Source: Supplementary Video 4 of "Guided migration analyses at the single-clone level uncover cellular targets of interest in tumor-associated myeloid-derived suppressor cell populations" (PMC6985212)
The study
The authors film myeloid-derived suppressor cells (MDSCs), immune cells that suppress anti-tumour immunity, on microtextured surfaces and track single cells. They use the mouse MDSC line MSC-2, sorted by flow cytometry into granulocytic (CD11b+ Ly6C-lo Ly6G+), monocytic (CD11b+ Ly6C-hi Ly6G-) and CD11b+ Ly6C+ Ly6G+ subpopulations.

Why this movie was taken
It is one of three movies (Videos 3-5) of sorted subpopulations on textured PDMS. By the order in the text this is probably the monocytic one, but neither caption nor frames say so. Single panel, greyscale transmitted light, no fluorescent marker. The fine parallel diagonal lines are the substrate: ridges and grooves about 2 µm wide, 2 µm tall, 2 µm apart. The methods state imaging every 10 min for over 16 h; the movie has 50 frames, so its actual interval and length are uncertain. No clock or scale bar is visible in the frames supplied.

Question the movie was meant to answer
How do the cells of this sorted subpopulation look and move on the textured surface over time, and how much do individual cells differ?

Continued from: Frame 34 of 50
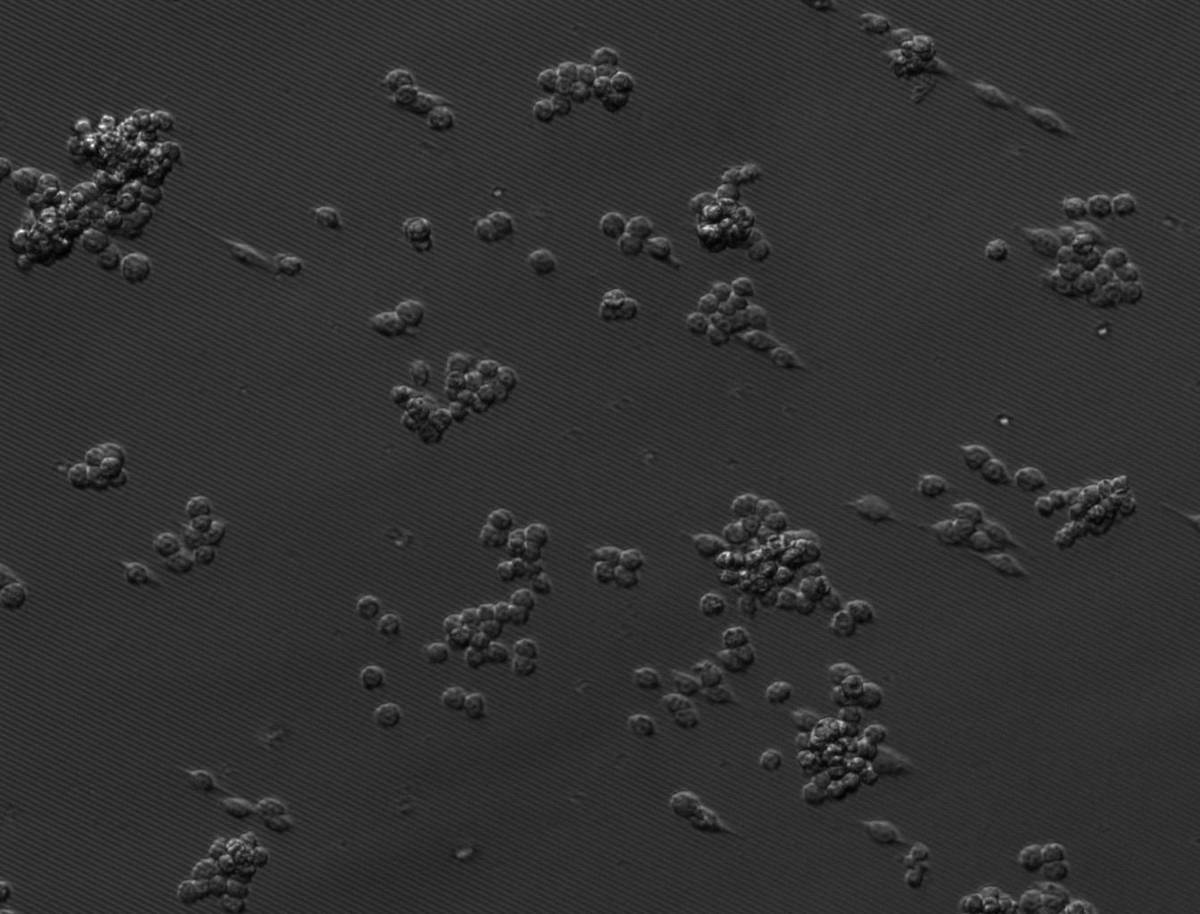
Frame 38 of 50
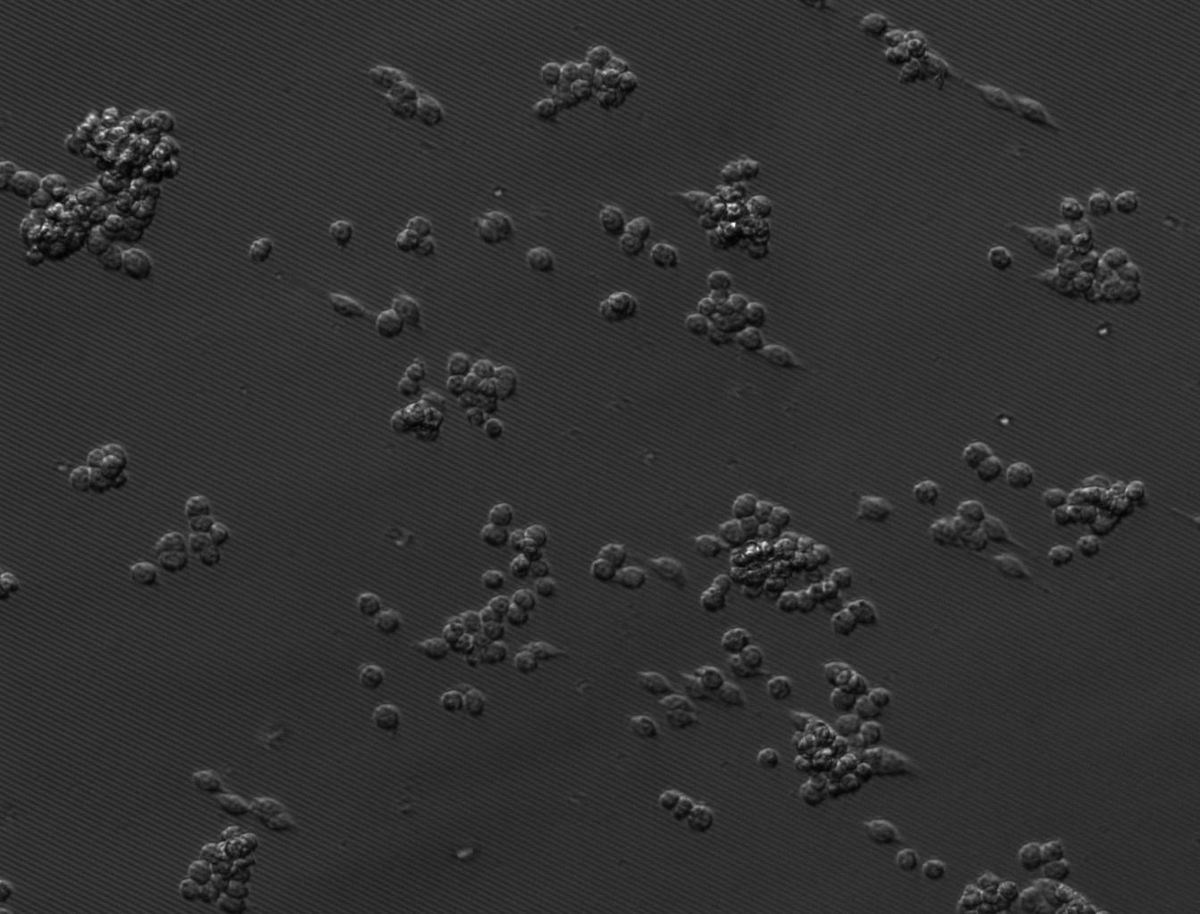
Cell contacts are releasing some cells into crawling without holding every partner. The quartet between the central clusters, whose cells had mostly stayed round, first draws out two neighbours along the ridges. One then leaves as a spindle, opening a gap of about a cell diameter. Quiescence here was therefore a state, not a fixed trait.

Where the largest cluster's escapee met a round cell, the two pass each other. The round cell stays compact while the spindle slides along its flank, partly beneath it, and runs on toward a nearby pair, covering about five diameters in all. Its trailing process is by then a long fibre reaching back to the cluster, so the front can advance while the rear stays anchored. The round cell backs about one and a half diameters toward the cluster. Passing without a stop argues against lasting attraction and against contact reversing the spindle.

Other cells lose polarity. The rear in-line spindle at a central cluster rounds up while its leader stalls, and a spindle-bearing pair near the bottom becomes three round cells, probably through division of one and rounding of the other. The compact right-hand cluster loosens and sheds round cells, so dispersal does not require elongation.

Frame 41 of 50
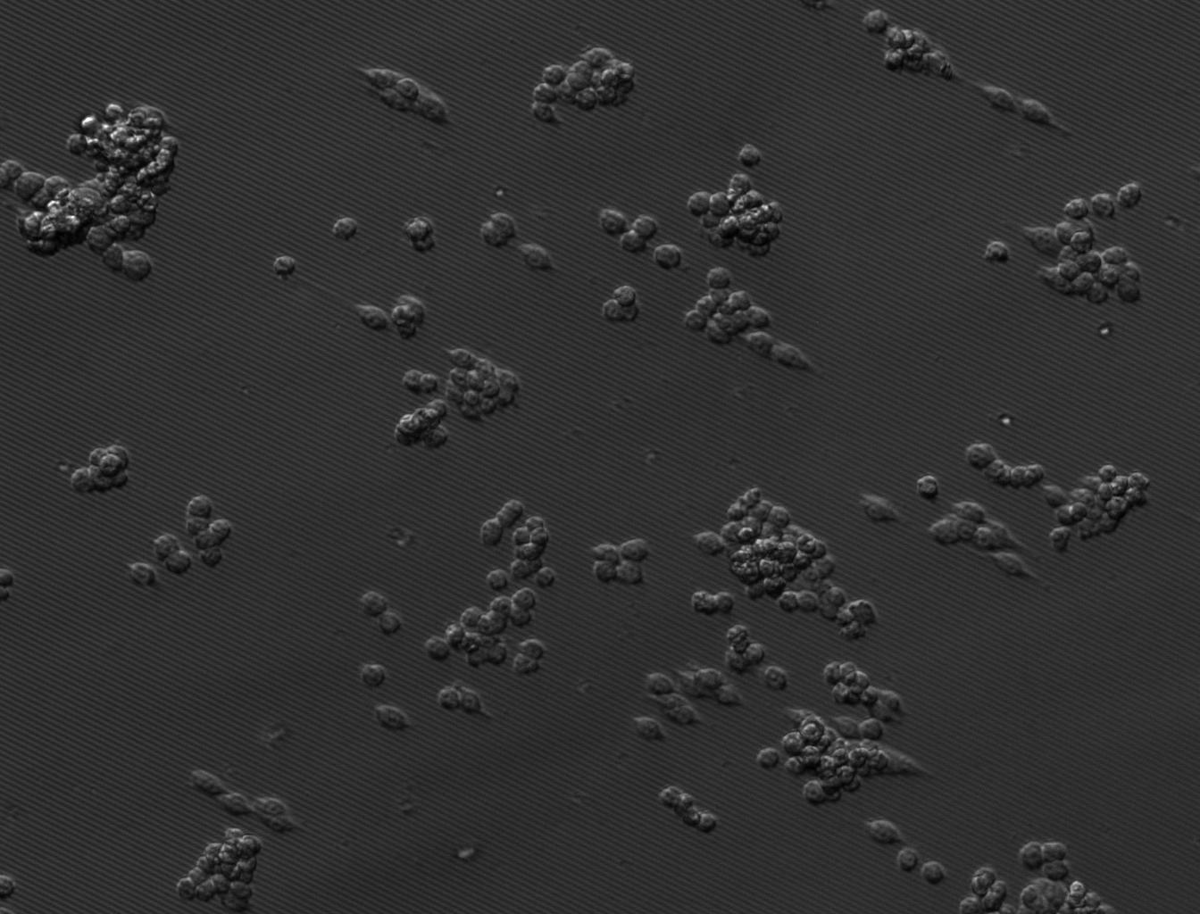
Polarity keeps switching in both directions, and a completed escape can be undone. The spindle that had left the quartet shortens, touches its old neighbours again and rounds up, restoring the four-cell group. My earlier account of contacts releasing it therefore described a temporary excursion. Probably a remaining tether pulled it back, though reversed crawling would look similar.

The largest cluster's escapee instead completes the longest run of the movie, about nine cell diameters since it left the margin, and reaches the nearby pair, which compacts as it arrives. A faint straight fibre lies behind it along the ridge axis and continues past the round cell toward the largest cluster, so it looks like the escapee's own trailing fibre rather than a link between the two cells. The round cell now reverses and moves about one diameter after the spindle, mostly in one step and beside this fibre; independent crawling or guidance along the fibre could both explain it.

Elsewhere several round cells draw out along the ridges, the upper-left group re-extends, and a second cell reappears behind the central in-line spindle, whose leader inches forward. Meanwhile spindles at two other cluster margins round up. At right, a round cell is replaced by two smaller ones, probably by division.

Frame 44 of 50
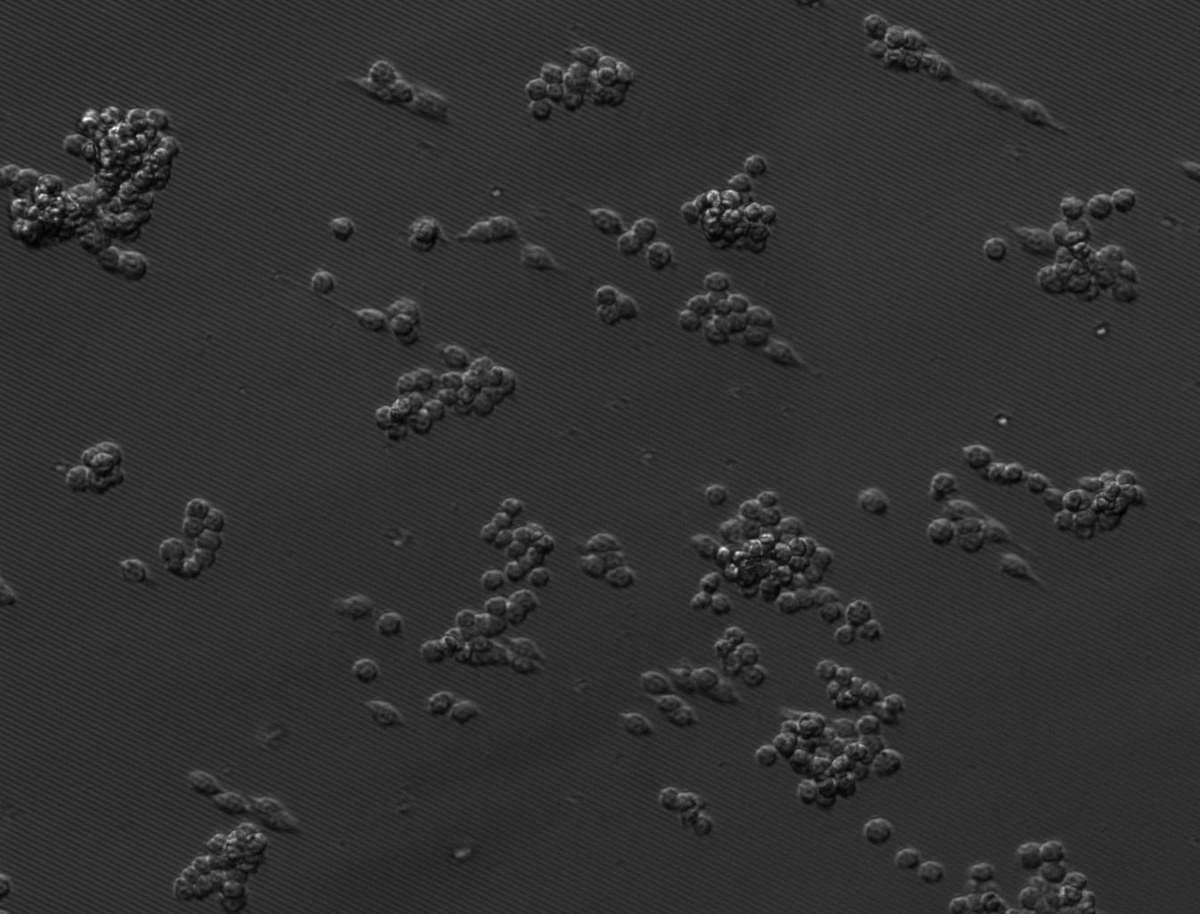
The round cell near the largest cluster keeps closing on the former escapee without becoming a spindle: it covers about two diameters along the ridge axis, now over several steps, while the spindle stays beside its group. It travels next to the former escapee's trailing fibre, which remains visible behind it toward the largest cluster. The stretch of fibre between the two cells therefore shortens because the round cell advances along it, and nothing shows that a tether hauls it. The fibre or the ridges beneath could be guiding the cell, which in either case crawls without an elongated body.

Polarity is lost quickly elsewhere. Two lone spindles and the long cells at the lower right cluster's margin round up with little travel, through contraction or perhaps before division. Meanwhile, one cell of an overlapping pair left of the upper central clusters extends obliquely across the ridges, so guidance remains leaky.

Cohesion also works both ways. Below the former escapee, two small groups join their larger neighbour in one band, and two lower-left groups merge, whereas the large central cluster sheds a round cell.

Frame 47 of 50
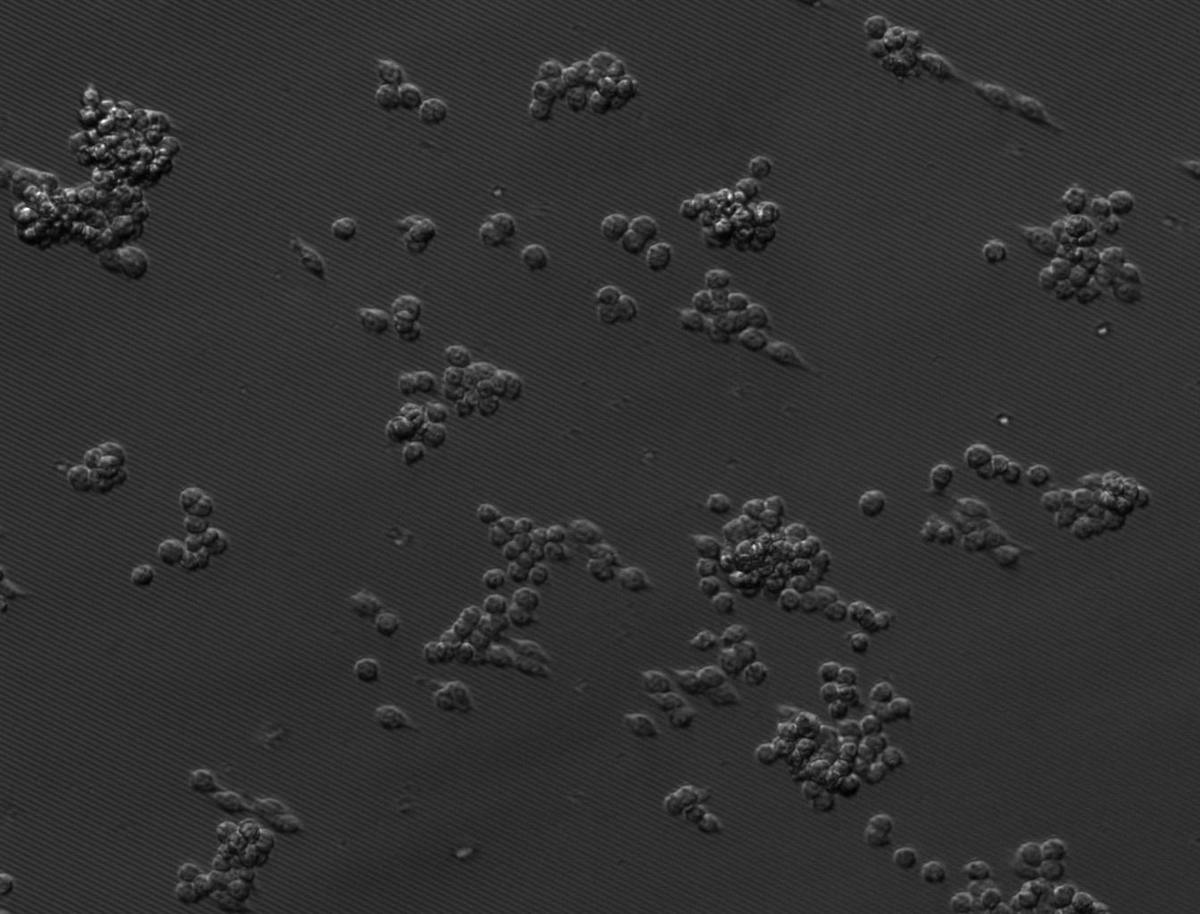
The round cell near the largest cluster leaves the former escapee's trailing fibre. It moves back and sideways about one diameter, mostly in the first step, then draws out into a spindle lying obliquely across the ridges. The fibre stays: with the cell off it, it can be followed as one straight line about nine diameters long from the former escapee back to the largest cluster, fainter by the end but still present. So the cell had been moving beside another cell's fibre, and fresh polarity with imperfect guidance explains its departure better than a snapped tether. Migrating cells of other types leave such retraction fibres in their wake (PMC9786993); here it probably means that the rear never fully let go.

Rounding now spreads through several small groups. The four-cell upper-left group loses its tapered ends, and a tapered cell left of the upper central clusters and a lone spindle at right also round up, all without changing cell number. They may be losing polarity or preparing to divide. One division does appear, at the edge of a small group at right, where a round cell is replaced by two smaller ones.

Cohesion is meanwhile redistributed. The cluster below the former escapee splits into two lobes, whereas the quartet elongates along the ridges and bridges to its neighbouring cluster, so spreading can also create contacts.

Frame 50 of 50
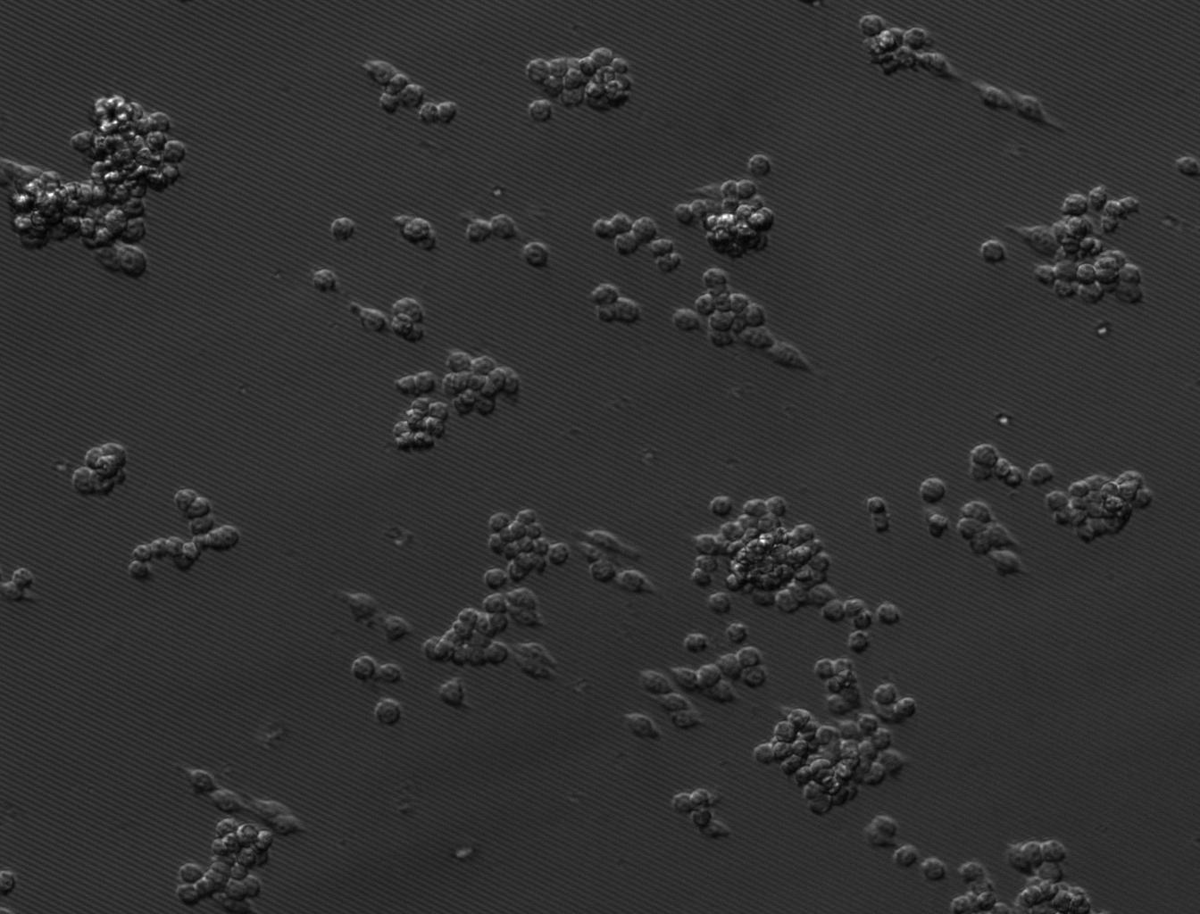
Division surges at the end. The lone round cell right of the large central cluster, two cells of the upper-left group and both end cells of the group left of the upper central clusters are each replaced by two smaller ones, four of the five between the same two frames. Three of them had rounded from a tapered or spread shape two or three frames before, so much of the rounding just seen was probably mitotic. Their timing could be chance or partial synchrony. The opposite end of the upper-left group tapers again.

The oblique spindle near the former escapee rounds up and moves about one diameter back toward it, mostly in the last step. In that step the long trailing fibre drops from view, and the former escapee keeps only a short process with a swollen tip. The fibre may have broken or been reeled in, although it has faded briefly before.

Left of the lower central clusters, one cell of a pair leaves along the ridges, travels over two diameters and joins a lone round cell. The quartet's bridge breaks and its cells stretch along the ridges.

Across this movie, cells differ strongly, but largely by switching among stationary, dividing and migratory states.

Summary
These myeloid cells balance substrate grip, attachment to neighbours, contraction and division. Ridges bias polarity along one axis, probably through actin and adhesions, while cell-cell attachment holds many cells back. Times are frame numbers: 50 frames span about 8 h at the stated 10 min, or longer if frames were skipped.

At frame 1 most cells are round, single or clustered, with few spindles. By frame 8 some crawl along the ridges; by 14 a nearly round cell has covered four to five diameters, while by 15 the largest cluster's leading cell has recoiled. From frame 9 onward round cells are replaced by two smaller ones, probably through division. Between frames 24 and 34 several cells leave clusters, including a new escapee from the largest cluster, which runs about nine diameters by 41 while trailing a thin fibre. By frame 41 the quartet's escapee has returned. Five cells divide between frames 47 and 49. By frame 50 clusters persist largely in place, and cells cover roughly 40% more of the surface than at the start, through growth, spreading or both.

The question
Partly answered. Most cells are round and clustered or nearly stationary. A minority crawl, mostly along the ridges and either way along the axis (31, 34), usually in bouts of one or two cell diameters. A few run much farther: a nearly round cell (1–14), the escapee (29–41), and a spindle that leaves the right-hand cluster and moves about three diameters by frame 24. Some move obliquely or across the ridges (28, 44–47), so guidance is incomplete. Individuals differ strongly, but much of this is switching: the quartet is round at frame 1, loses and regains a cell by 41, and is stretched by 50. Shape predicts movement poorly: the upper-right two-spindle chain stays aligned yet almost stationary from frame 20 to 50. The movie gives no flat control or subpopulation comparison and cannot identify the subpopulation. In a companion movie without visible ridges (Video 1), many cells spread with several processes in different directions, but its population may differ.

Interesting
1. A crawling cell can stay anchored far behind. The escapee's trailing fibre reaches back about nine diameters to the largest cluster and is seen intermittently until frame 49. A round cell passes it, follows beside the fibre, leaves and returns (34–50). Confidence is high that the fibre belongs to the escapee, low that it guides or pulls the other cell. Membrane and actin labels and laser cutting would test it.

2. Rounding mixes mitosis with lost polarity. Several cells round and split two or three frames later (14–16, 16–18, 46–49), while the spindle detached by 28 rounds and then tapers again by 32. In other cells, interphase rounding after lost adhesion closely resembles mitotic rounding (PMC10165398), so shape alone cannot separate them. Confidence is high that divisions occur, moderate for individual cases because cells stack. A histone and cell-cycle reporter, with tracking, would separate the two.

3. Neighbour adhesion may limit dispersal more than guidance does. Escapees recoil or return (15, 41), and clusters stay largely in place, yet cells that break free can run far. Confidence is moderate, since weak motility of most cells would look similar. Blocking integrins or other adhesion molecules, and comparing sparse, dissociated cells on ridged and flat PDMS, would test it.

